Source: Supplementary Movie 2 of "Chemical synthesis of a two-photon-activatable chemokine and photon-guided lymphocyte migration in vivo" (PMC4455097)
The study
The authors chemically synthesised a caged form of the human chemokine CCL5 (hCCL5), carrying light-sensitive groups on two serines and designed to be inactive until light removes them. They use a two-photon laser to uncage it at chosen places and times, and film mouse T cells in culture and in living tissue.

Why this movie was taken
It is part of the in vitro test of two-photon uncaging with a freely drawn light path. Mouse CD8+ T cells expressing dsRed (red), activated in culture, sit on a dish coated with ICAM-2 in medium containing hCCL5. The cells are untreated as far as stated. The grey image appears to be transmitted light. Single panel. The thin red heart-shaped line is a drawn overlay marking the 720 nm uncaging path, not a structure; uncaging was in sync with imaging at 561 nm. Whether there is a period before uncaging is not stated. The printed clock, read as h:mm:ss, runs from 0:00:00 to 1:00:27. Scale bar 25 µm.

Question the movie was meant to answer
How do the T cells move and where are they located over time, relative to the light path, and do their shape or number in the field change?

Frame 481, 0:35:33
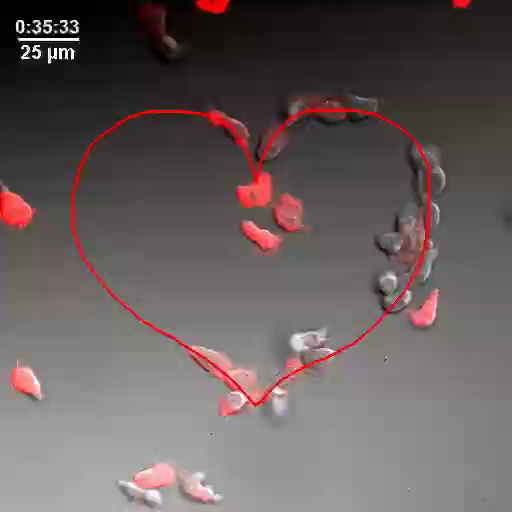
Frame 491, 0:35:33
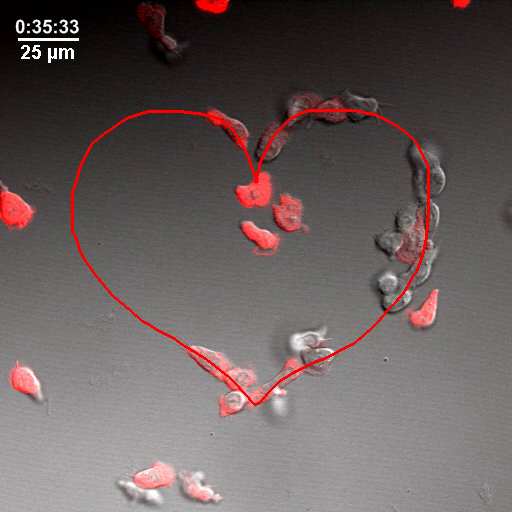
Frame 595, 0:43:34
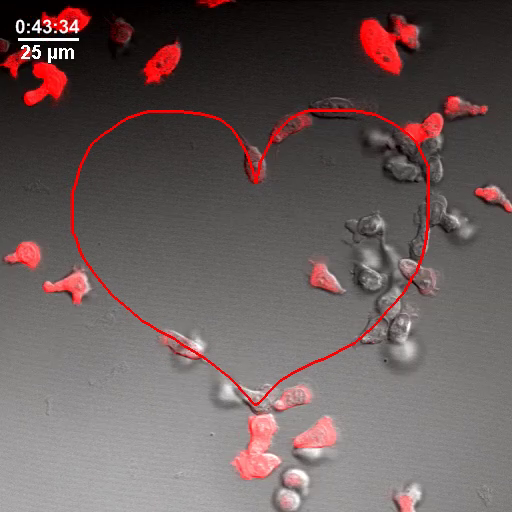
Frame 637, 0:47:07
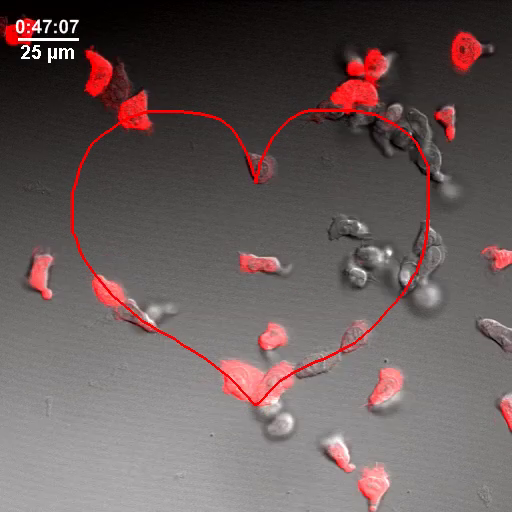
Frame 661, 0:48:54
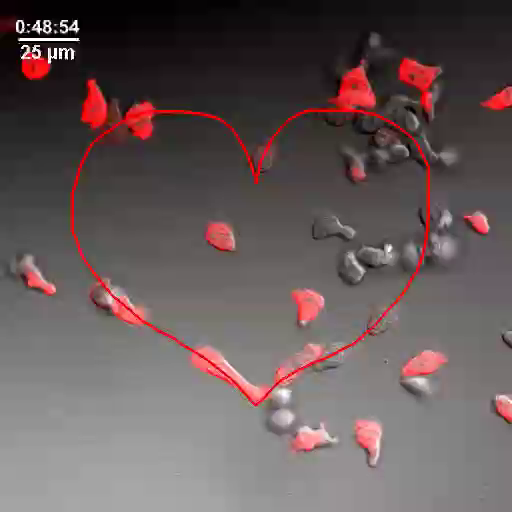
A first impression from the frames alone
Dim and dark cells seem to leave the path, stay marked, and return. Seen: a dim cell leaves the notch cluster upward (0:31-0:32) and is near the top edge at 0:33:47-0:37:20. A similarly dim cell is at the top left from 0:40:54 and crawls down to the upper left arc by about 0:48:54. Separately, a dark cell leaves the right flank at 0:24:00 and crawls to the upper right edge by 0:29:20, and a dark cell is seen entering from that corner at 0:40:54-0:42:40. Established: bleached fluorescent protein recovers slowly because new dsRed must be made and mature. Inference: bleaching works as an accidental memory of past exposure. These could be cells that escaped, spent roughly 10-15 minutes away and were attracted again, as receptor desensitisation followed by resensitisation would allow. Identity across the gaps is not proven, and cells that were always weakly labelled exist (one pale round cell at the start).

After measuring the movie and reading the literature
Laser-faded T cell leaves chemokine path, then returns
Of five faded T cells seen leaving a laser-drawn chemokine path, one stepped about a cell width away and came back in full view, and one probably made a 40-micrometre, 15-minute round trip, but the film cannot show why they left or returned.

What cannot be tested comes first. This is one movie, with no receptor readout, no dsRed control without uncaging, and no other movie carrying the mark. The cause of leaving and returning is therefore open.

The question is whether T cells that have sat on the chemokine-releasing path leave it and come back. Their history may be readable because the laser also seems to fade their dsRed. Red signal at the notch tip fell while a cell sat there, then rose as brighter cells crowded in. Among 281 sightings of off-path cells outside the heart in the first half hour none was faintly red; such cells appear from about 32 min. That count misses fully dark cells, including one that left the right flank at about 24 min. The cells discussed below were already dim when first measured, so fading on the path is inferred for each.

Five dim or dark cells were seen leaving. One returned in unbroken view: on the left arc it stepped about one cell width off the path and rejoined within about 4 min. One probably returned. It peeled off the notch cluster, crawled almost straight away at 7-11 µm/min and left the top of the field at 37.3 min. At 40.0 min a similarly dim cell was at the top edge, 13 µm further along the same drift, and reached the path at about 48 min, with 10 of 10 steps pointing towards it. The gap is under three minutes; I put identity at about 80%, because a second dim cell came in from out of view. Three leavers were not seen to return. The proposed return at top right fails: that object is out of focus, trails a bright cell and is lost.

Bright cells outside the path are also drawn to it after 30 min (mean cosine 0.5-0.6 beyond 25 µm), so return needs only a gradient and a cell able to sense it. At 10-30 min there was no such pull beyond 40 µm. Loss of direction at the source, persistent crawling and recapture is the economical account, though the exit was unusually straight. Receptor desensitisation and recovery is possible, since CCR5 recycles, but nothing here shows it. Crowding may contribute.

The paper reports accumulation only (Fig. 2b). The nearest known work is neutrophil dispersal from wounds. What is new is small: one certain short excursion and one probable long one. The deciding test is wide-field tracking with a deliberate photoconvertible mark and surface CCR5.

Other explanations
(a) CCR5 desensitisation on the path, then resensitisation off it: about 15%, untested. For: straight departure from an active source, about 15 min out, return; CCR5 is recycled after desensitisation (PMC4414452). Against: no readout; L1 lingers beside the notch for minutes before leaving; it already points at the path when it re-enters at 40 min (2-4 µm/min), so no switch is visible; L4 rejoins within about 4 min; 3 of 5 leavers and the second dim cell were not seen to return; many bleached cells stay.
(b) Crowding, a push, or a local lapse of the source: about 15-20%. For: other notch cells leave downward at 31-33 min as L1 goes up. Against: L2-L5 leave other sites at other times; frame timing shows no gap.
(c) Laser damage making cells leave: under 5%. L1 crawls, polarises and returns.
(d) The returner is another dim cell: about 20%.
(e) Compression, focus or repeated frames: under 3% for L1 and L4; likely for the top-right dark object.

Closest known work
Nearest: PMC6856356 (opened): zebrafish neutrophils cluster at wounds and disperse; Cxcr1 desensitises while Cxcr2 sustains bidirectional motility; forward and reverse tracks measured. Same: leukocytes leave an attractant source. Left as new: single T cells leaving and rejoining a light-defined CCL5 source, n=1 unbroken and n=1 probable.
PMC2752192 (opened): keratocytes leave fibronectin paths by adaptation and rejoin after a calcium burst. Differs: cell type, adhesive cue.
PMC3064588 (opened): T cells move away from a CCL19 gradient in a CCL21 background. Differs: two ligands, no return.
PMC4414452 (opened): CCR5 recycled after desensitisation; CHO cells, mechanism only.
PMC4876456 (search abstract only): laser tagging of cells via photobleaching for tracking.
PMC4455097 (source, opened): accumulation only.

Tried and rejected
Top-right dark object as the return of L2: rejected (about 10 min gap, out of focus, trailing a bright cell). Second dim cell as L1: rejected on speed; a search for its origin on the left arc gave no source. Dimness as plain baseline variation: weakened, not excluded, by 0 of 281 early sightings, since the mask misses dark cells. Line movies as a test of return: unmarked cells cross in clusters, so no identity. Attraction in 0-10 min: index 0.22+-0.11 at 12-25 µm but negative at 25-40 µm (-0.30+-0.14, n=21). Limits: the L1 track merges with touching bright cells and is unreliable after about 51 min; direction tracks are automatic and not hand checked.

